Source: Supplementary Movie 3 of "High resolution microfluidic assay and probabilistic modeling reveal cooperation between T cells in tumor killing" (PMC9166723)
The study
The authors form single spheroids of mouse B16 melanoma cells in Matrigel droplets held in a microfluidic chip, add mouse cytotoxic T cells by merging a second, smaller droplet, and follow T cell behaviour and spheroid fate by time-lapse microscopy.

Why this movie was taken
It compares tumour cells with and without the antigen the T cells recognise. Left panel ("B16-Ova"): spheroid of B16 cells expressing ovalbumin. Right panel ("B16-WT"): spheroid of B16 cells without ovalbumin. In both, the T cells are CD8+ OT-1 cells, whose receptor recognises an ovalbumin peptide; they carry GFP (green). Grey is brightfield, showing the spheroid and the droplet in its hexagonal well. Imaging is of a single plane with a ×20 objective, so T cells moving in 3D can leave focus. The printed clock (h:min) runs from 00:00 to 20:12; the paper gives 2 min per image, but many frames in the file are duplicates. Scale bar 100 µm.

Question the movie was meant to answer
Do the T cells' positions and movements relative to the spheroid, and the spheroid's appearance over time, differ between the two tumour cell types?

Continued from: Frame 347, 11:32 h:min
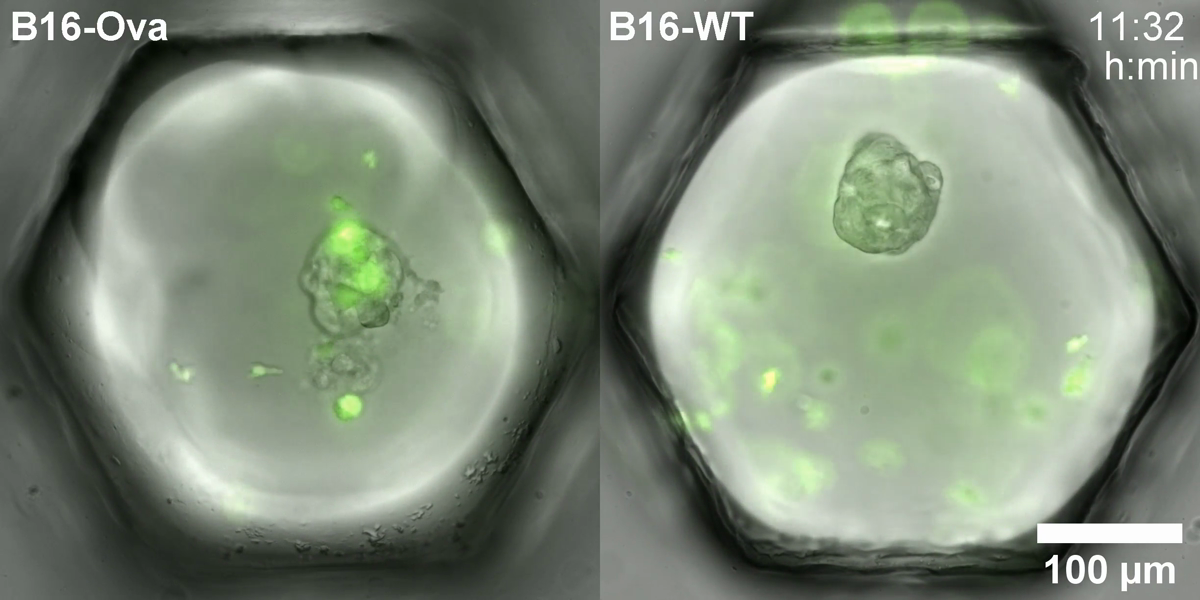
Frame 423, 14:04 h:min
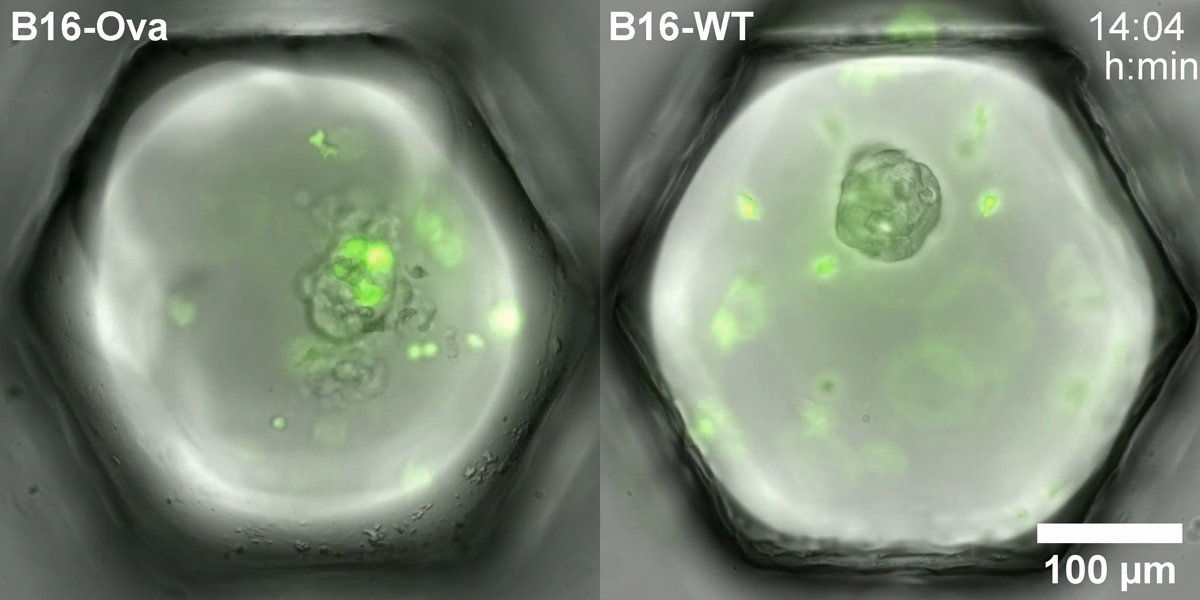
The OT-1 T cells' sustained engagement with the B16-Ova upper pole is now accompanied by its breakdown. GFP forms a broad cap over the pole and adjacent flank from 12:00 to 12:48; rounded bodies already lie beyond the pole by about 12:48 and become a granular field by 13:12–13:36. By 14:04 a loose fragment field about 30 µm deep replaces the smooth border, while bright, rounded T cells lie where debris meets the remaining tumour. This third damaged site, again where T cells had gathered, strengthens the case for antigen-directed killing, probably by perforin and granzymes. The T cells may be advancing to surviving targets as dead cells detach. The coherent tumour is now smaller, though its lower part still holds together.

The T cell beside the older fragments has left by 12:00, so any hold there was brief. Others collect in the gel beside the damaged flank, possibly through chemokine.

B16-WT stays intact. Several T cells come within roughly 20–40 µm by 14:04 without visible attachment, and the projecting cell merges into a rounder outline, suggesting compaction.

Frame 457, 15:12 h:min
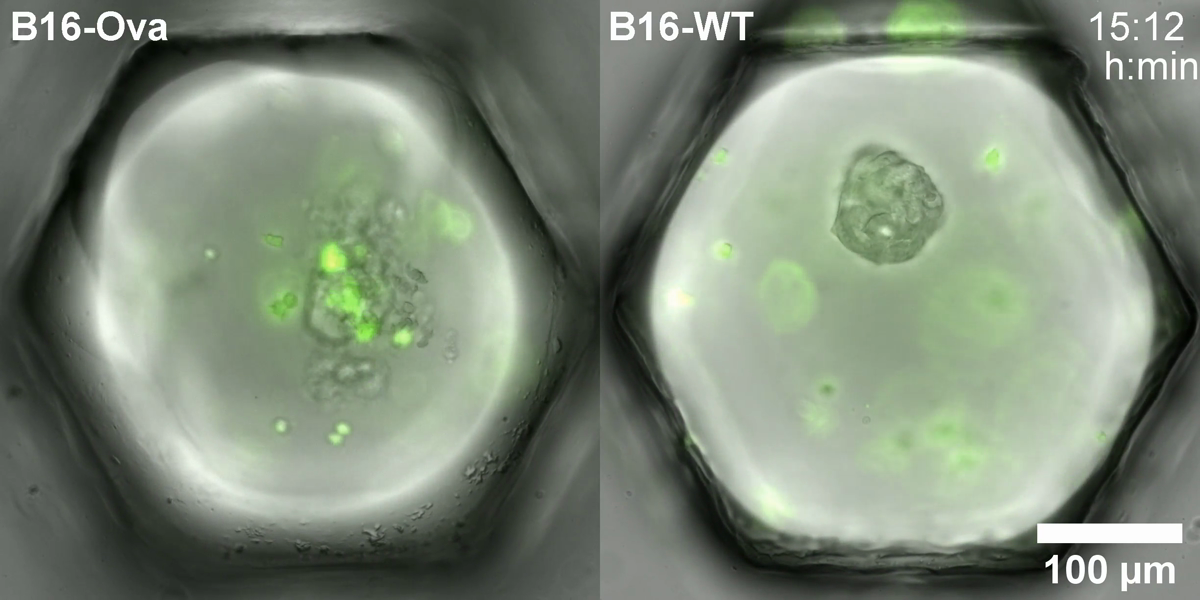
The OT-1 T cells now work into what remains of the B16-Ova tumour while dead material accumulates behind them. They mass at the edge of the upper fragment field at 14:16, then separate. A bright group stays at the upper shoulder, while GFP extends through the centre by 14:40–14:48 and reaches the lower flank by 15:12. Debris now covers most of the upper and outer flank, leaving a coherent remnant of roughly 45–50 µm. This order fits T cells releasing dying targets and engaging survivors, probably killing them serially, although death of previously hit cells may also contribute. Another T cell, probably tracked from the gel above, descends at about 1.5 µm/min and two lie near the opposite flank by 15:12, consistent with continuing recruitment.

B16-WT remains whole. A T cell about 30 µm away at 14:40 is gone by 14:48, without visible retention. One tumour corner draws into a small point from 14:40 onward, suggesting that these living cells are protruding again.

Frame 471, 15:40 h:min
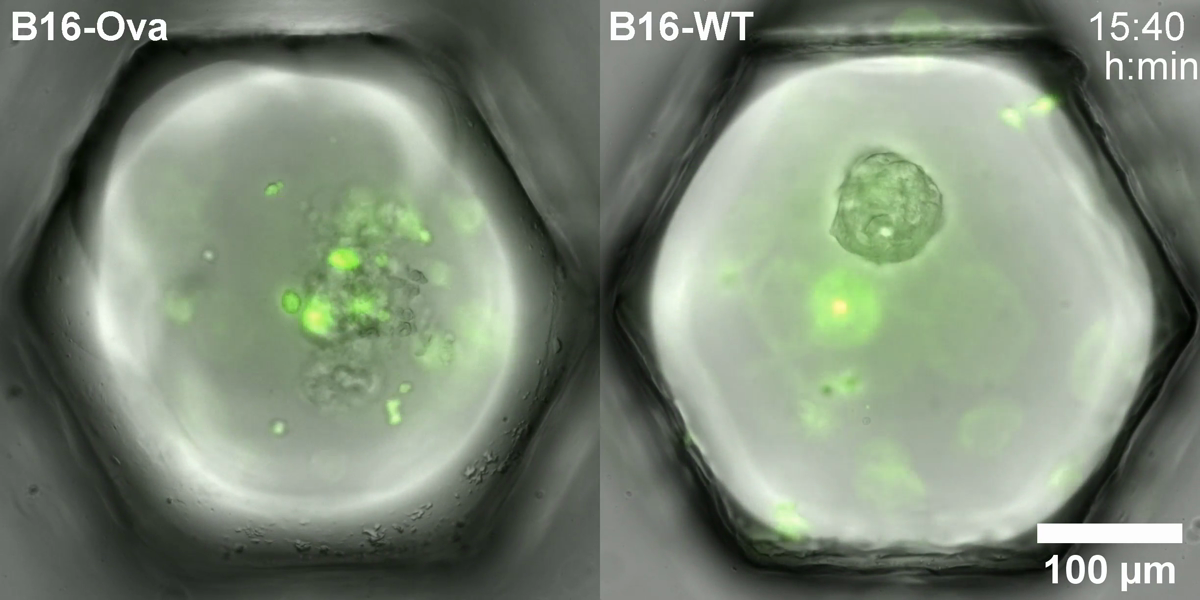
The last coherent part of the B16-Ova tumour holds on beneath the OT-1 T cells as its interior turns granular. GFP shifts from the remnant's centre to its lower border and forms a crescent along it at 15:20–15:28, suggesting T cells spread against the surviving cells. By 15:36 GFP gathers at the lower corner away from the older debris and dark, granular material lies beside it, but in brightfield a rounded lower and outer contour can still be followed to 15:40. The remnant is therefore deteriorating, as expected if cells hit by perforin and granzymes are dying one after another, rather than collapsing at once; bright T cells over it hide part of its edge, and nothing here reports caspase activity. A bright group stays at the upper shoulder throughout, another T cell rounds up beside the lower corner, and GFP also spreads into the upper debris, so dead material does not exclude T cells.

B16-WT remains whole, its pointed corner persisting. A bright T cell comes into view about 30 µm below it by 15:36–15:40, without visible contact.

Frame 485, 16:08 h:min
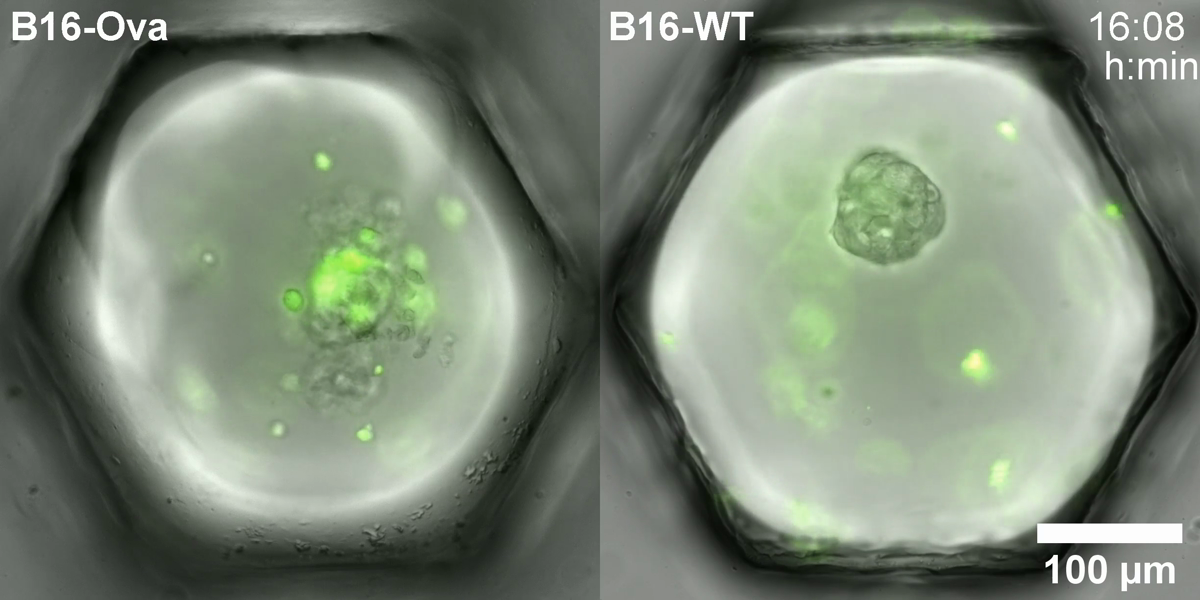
The OT-1 T cells now draw together on what remains of the B16-Ova tumour. The separate groups at the upper shoulder and lower corner join along one side by 15:52, and by 16:08 they form a broad cap over a body about 50–55 µm across. GFP thins in the upper debris while more T cells line the opposite flank, as expected if they leave spent material for targets still presenting peptide, though depth shifts could contribute. The remnant's rounded contour persists beneath the cap and shows more clearly: some tumour cells may survive, or dying ones may have swollen. One round T cell holds beside this core throughout, while another crosses the gel above at about 1.5 µm/min without turning in, so attraction is not universal.

B16-WT stays whole, its pointed corner intact. The T cell below it appears to move away by 15:52 and is no longer identifiable at 16:00, while others roam farther off: motility without retention.

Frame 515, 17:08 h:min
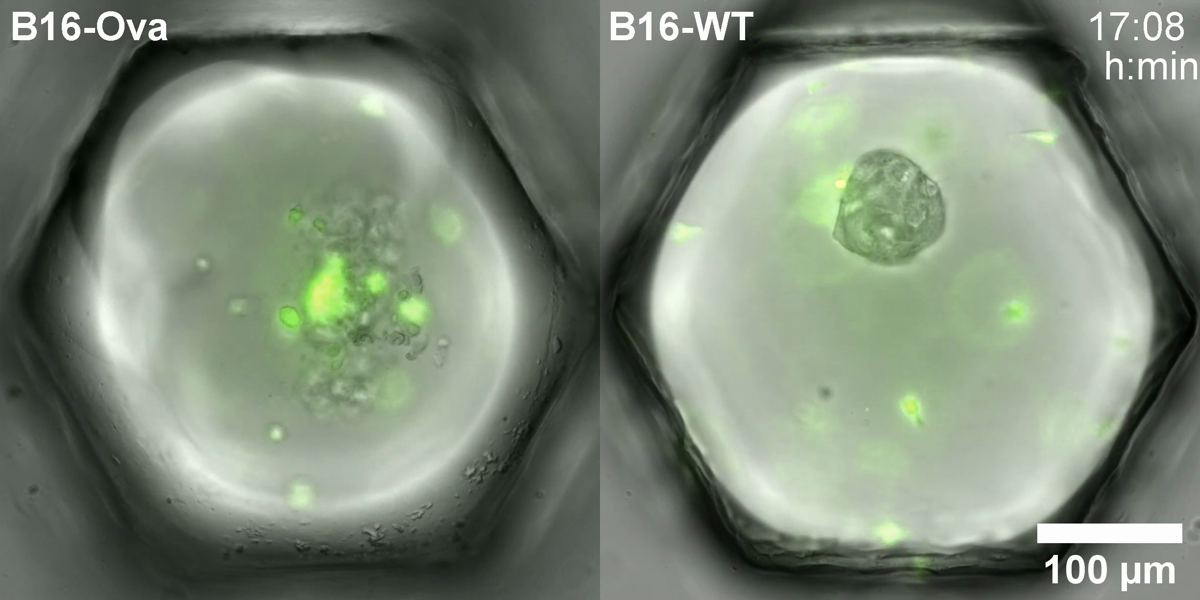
The OT-1 T cells now contract onto one side of the B16-Ova remnant as its remaining structure fades. Their broad cap persists to about 16:28, then narrows into a dense mass roughly 25 by 45 µm by 17:08. The rounded tumour contour beneath it is no longer distinct, and granular debris occupies most of the former spheroid. Any survivors are probably few and may lie under this cluster, where residual peptide–MHC and T cell adhesion could hold it together, though focus limits this reading. One T cell remains rounded beside the mass throughout, GFP persists at the outer debris from 16:40, and two small GFP-positive bodies edge the upper debris by 17:08.

A T cell, probably one cell throughout, approaches B16-WT at about 2–3 µm/min from 16:28 and touches it by 16:56. GFP remains at that edge at 17:08, so neither approach nor a contact of about 12 minutes requires ovalbumin. The tumour stays intact; this contact is still too short to call retention.

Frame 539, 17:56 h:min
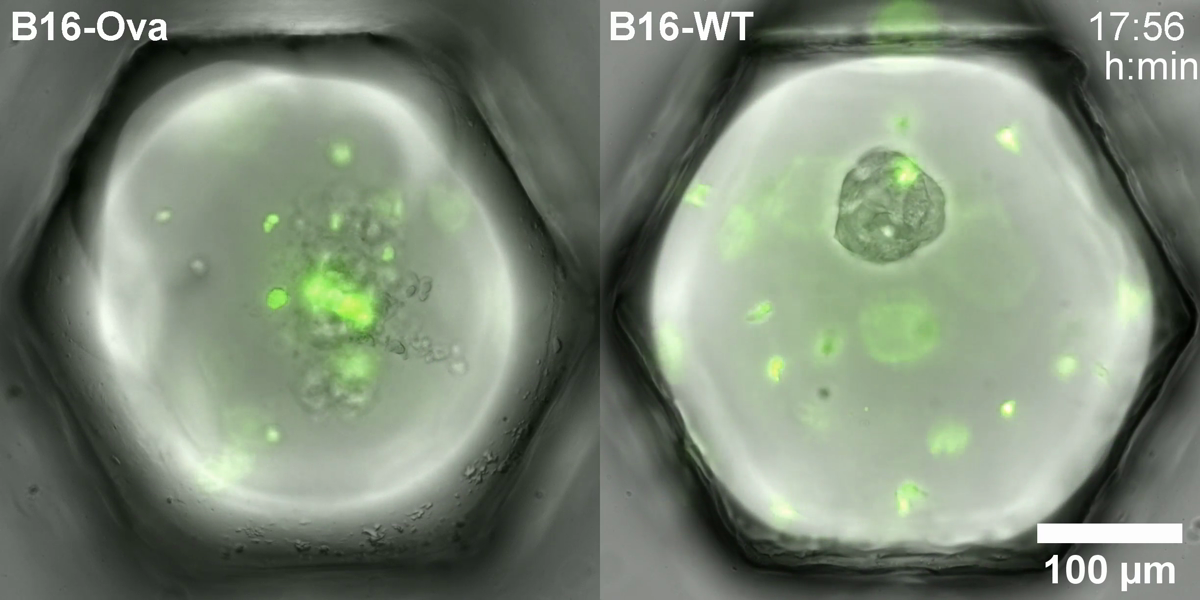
The OT-1 T cells on the B16-Ova remnant now spread back across its core. Their dense mass, confined to one side at 17:08, extends inward from about 17:24 and becomes an oblique band roughly 55–60 µm long by 17:56. With no coherent tumour contour to be seen, residual antigen, a few hidden survivors or T cell–T cell adhesion could be holding them together. GFP leaves the outer debris after 17:32 and appears, blurred, in the lower debris, so some T cells probably still move between sites. Small GFP-positive bodies dot the upper debris from 17:40; these could be small T cells or fragments of dying ones.

At B16-WT, the edge contact ends by about 17:16. From 17:32, GFP, probably one T cell, passes from the lower flank across the spheroid to the upper pole at a steady 3 µm/min or so. Such crossing without pausing, over, under or through an intact tumour, is what scanning without a stop signal should look like.

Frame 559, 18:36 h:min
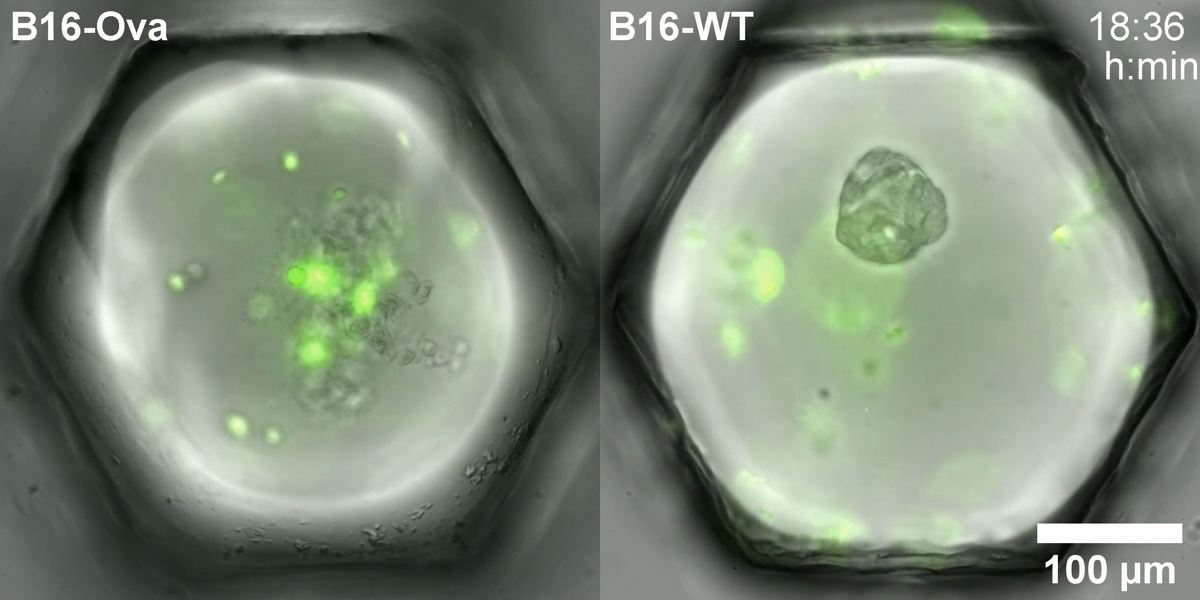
The OT-1 T cells now break up their dense band over the B16-Ova remnant. The round T cell that had held beside it since about 15:52 closes the gap by 18:08, and from about 18:24 the band divides, leaving three bright groups by 18:36: one beside that round cell, one deeper in the core and one nearer the lower debris. With no coherent tumour visible, T cells are probably losing a shared target and sampling scattered remnants, though depth shifts could contribute.

One small GFP-positive body beside the upper debris changes shape and moves about 45 µm into the gel at roughly 1 µm/min. That one is a living T cell, not a fragment. Others probably leave too, as bright GFP has largely cleared from the upper debris.

At B16-WT, the crossing T cell lies flattened along the upper pole at 18:08 and is gone by 18:16. It released an intact tumour, so even flattened contact does not require antigen. Blurred GFP overlapping the lower flank at 18:36 is too defocused to show contact.

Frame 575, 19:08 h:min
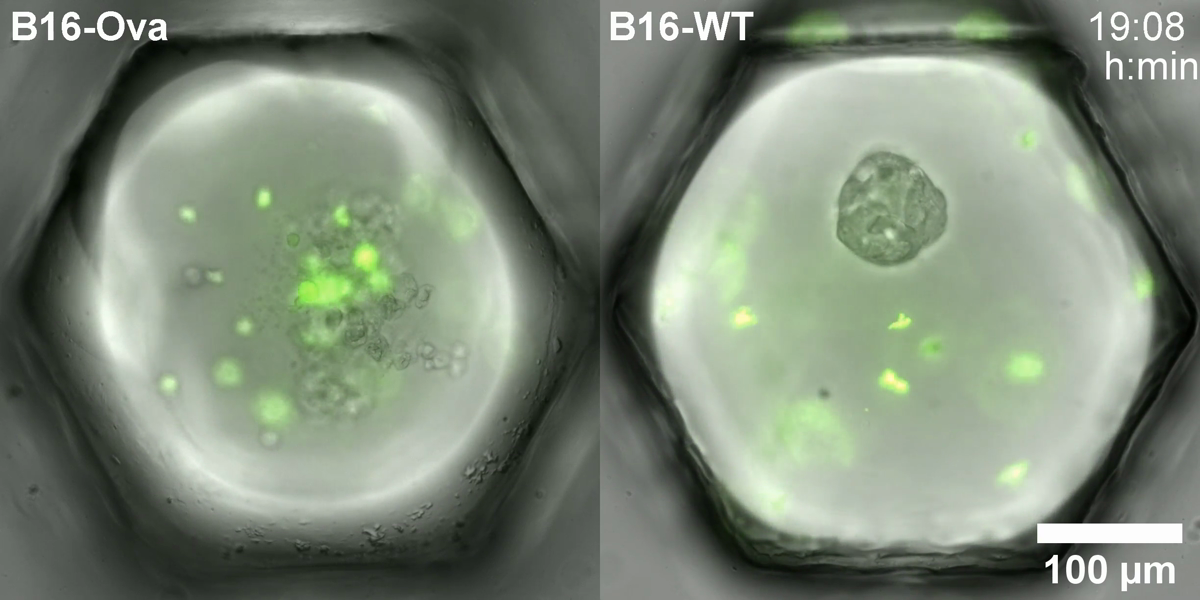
The OT-1 T cells continue to loosen from the B16-Ova remnant, but only in part. The group nearer the lower debris disperses from about 18:48, and a blurred GFP-positive body, probably one of its T cells, drifts into the gel at about 1.5 µm/min. Where that group lay, rounded bodies and granules are exposed, with no coherent tumour, which weakens the idea that many survivors lay hidden there. The other two groups stay over the core to 18:56, then draw closer; by 19:08 the one beside the round T cell has lengthened. Residual peptide–MHC or T cell–T cell adhesion may hold them. Another T cell appears at the edge of the upper debris from 19:04, so the wreckage is still being revisited.

B16-WT stays compact and intact. The blurred GFP clears its lower flank by 18:48, suggesting a T cell passing at another depth. Another comes within about 20 µm and backs off, while a bright T cell below moves away at roughly 2 µm/min: search continues without retention.

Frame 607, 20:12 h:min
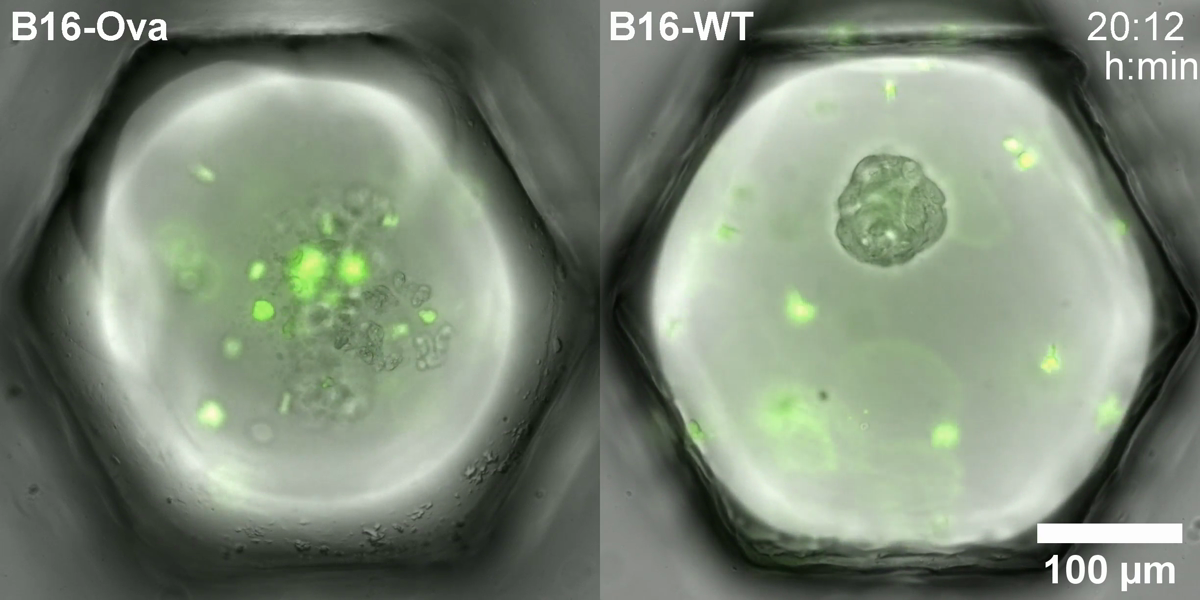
The OT-1 T cells over the B16-Ova wreckage regroup rather than simply disperse. Their band breaks up by 19:20, two groups join into a dense cluster by 19:40 that holds to 20:00, then two groups reappear by 20:12. The earlier loosening was therefore reversible. With no coherent tumour visible, residual peptide–MHC or T cell–T cell adhesion probably drives the clustering, though hidden survivors remain possible. The round T cell separates from the core and moves about 30 µm outward at 0.5 µm/min, staying rounded, perhaps spent, dying or passively carried. From 19:52 other T cells visit the outer fragments, which also rearrange, possibly through pushing.

B16-WT stays compact and intact; a T cell about 20 µm away at 19:40 is gone by 19:52. Despite this droplet's many T cells, only the antigen-bearing tumour accumulated them and broke apart, supporting antigen-dependent killing, although this is one droplet each without a death reporter.

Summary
OT-1 T cells search the gel by crawling and examine tumour cells by touch. From other work, recognising ovalbumin peptide on MHC class I triggers synapse formation and perforin–granzyme killing. In the B16-Ova droplet, early contacts were mobile and reversible: one T cell probably stayed almost two hours, then returned to the gel by 04:12. Another flattened on the lower edge (05:28–05:48), where granular, apoptotic-looking fragments formed from 06:00 and made a clear cluster by 06:56. Others gathered at the flank and upper pole, some holding sites for over an hour while others moved or left. Damage followed at both places, clearly at the upper pole by 13:12–14:04. The remnant turned granular beneath T cells, kept a rounded contour to about 16:36, and no coherent tumour was visible from 17:08. T cell clusters split and re-formed on the wreckage until 20:12. B16-WT, despite many motile T cells nearby, gained no T cell cluster. It stayed whole, drew in its projecting cell and became rounder.

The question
Yes, both differ. T cells accumulated and lingered on B16-Ova, which fragmented piecemeal where they had gathered (06:56, 11:32, 14:04, 17:08). On B16-WT, T cells came singly: most approached, touched or crossed it and left, including a flattened contact at 18:08, but one probably circled it from 05:40 to 10:16 at 3–4 µm/min; it remained intact at 20:12. Neither contact nor long residence by one T cell therefore distinguished the tumours; halting, accumulation and damage did. The movie shows this contrast clearly for these two droplets, but answers the causal question only partly. There is one droplet per condition, with unequal T cell numbers and no death reporter or T cell-free control. A single plane cannot separate infiltration from overlap, or establish total T cell numbers on either tumour.

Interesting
First, visible damage took about six hours to appear, and gathering became more obvious around and after it. Engaged T cells can recruit others through CCL3 and CCL4 [PMC7669268], IFN-γ may raise peptide–MHC, or sublethal hits from several T cells may have to add up, as reported for B16F10-OVA [PMC8410835]. The sequence is fairly clear, the cause uncertain. Test by varying T cell number and by blocking CCR5 or IFN-γ, with a caspase reporter in 3D.

Second, a T cell apparently patrolled B16-WT for about four and a half hours without antigen. Integrin adhesion or the tumour–gel boundary could confine it. I am confident that GFP stayed within the outline, less so that it was always one cell. Test with 3D tracking, LFA-1 blockade and inert beads of the same size.

Third, T cells kept regrouping after the coherent tumour disappeared (17:08–20:12). Residual antigen, hidden survivors or LFA-1–ICAM-1 adhesion, which clusters CD8+ T cells in mouse melanoma [PMC6143661], could hold them. I am confident in the clustering, not its cause. Test with tumour viability labels, LFA-1 blockade and antigen-negative debris.

Fourth, B16-WT absorbed its protrusion and rounded: its long axis fell from about 100 to 82 µm and its outline area by about 15%, with no net growth in 20 hours. It may be compacting, or its growth may be restrained by the gel or T cell cytokines. I am confident in the shape change, less so about growth. Test with T cell-free droplets, volumetric imaging and a cell-cycle reporter.

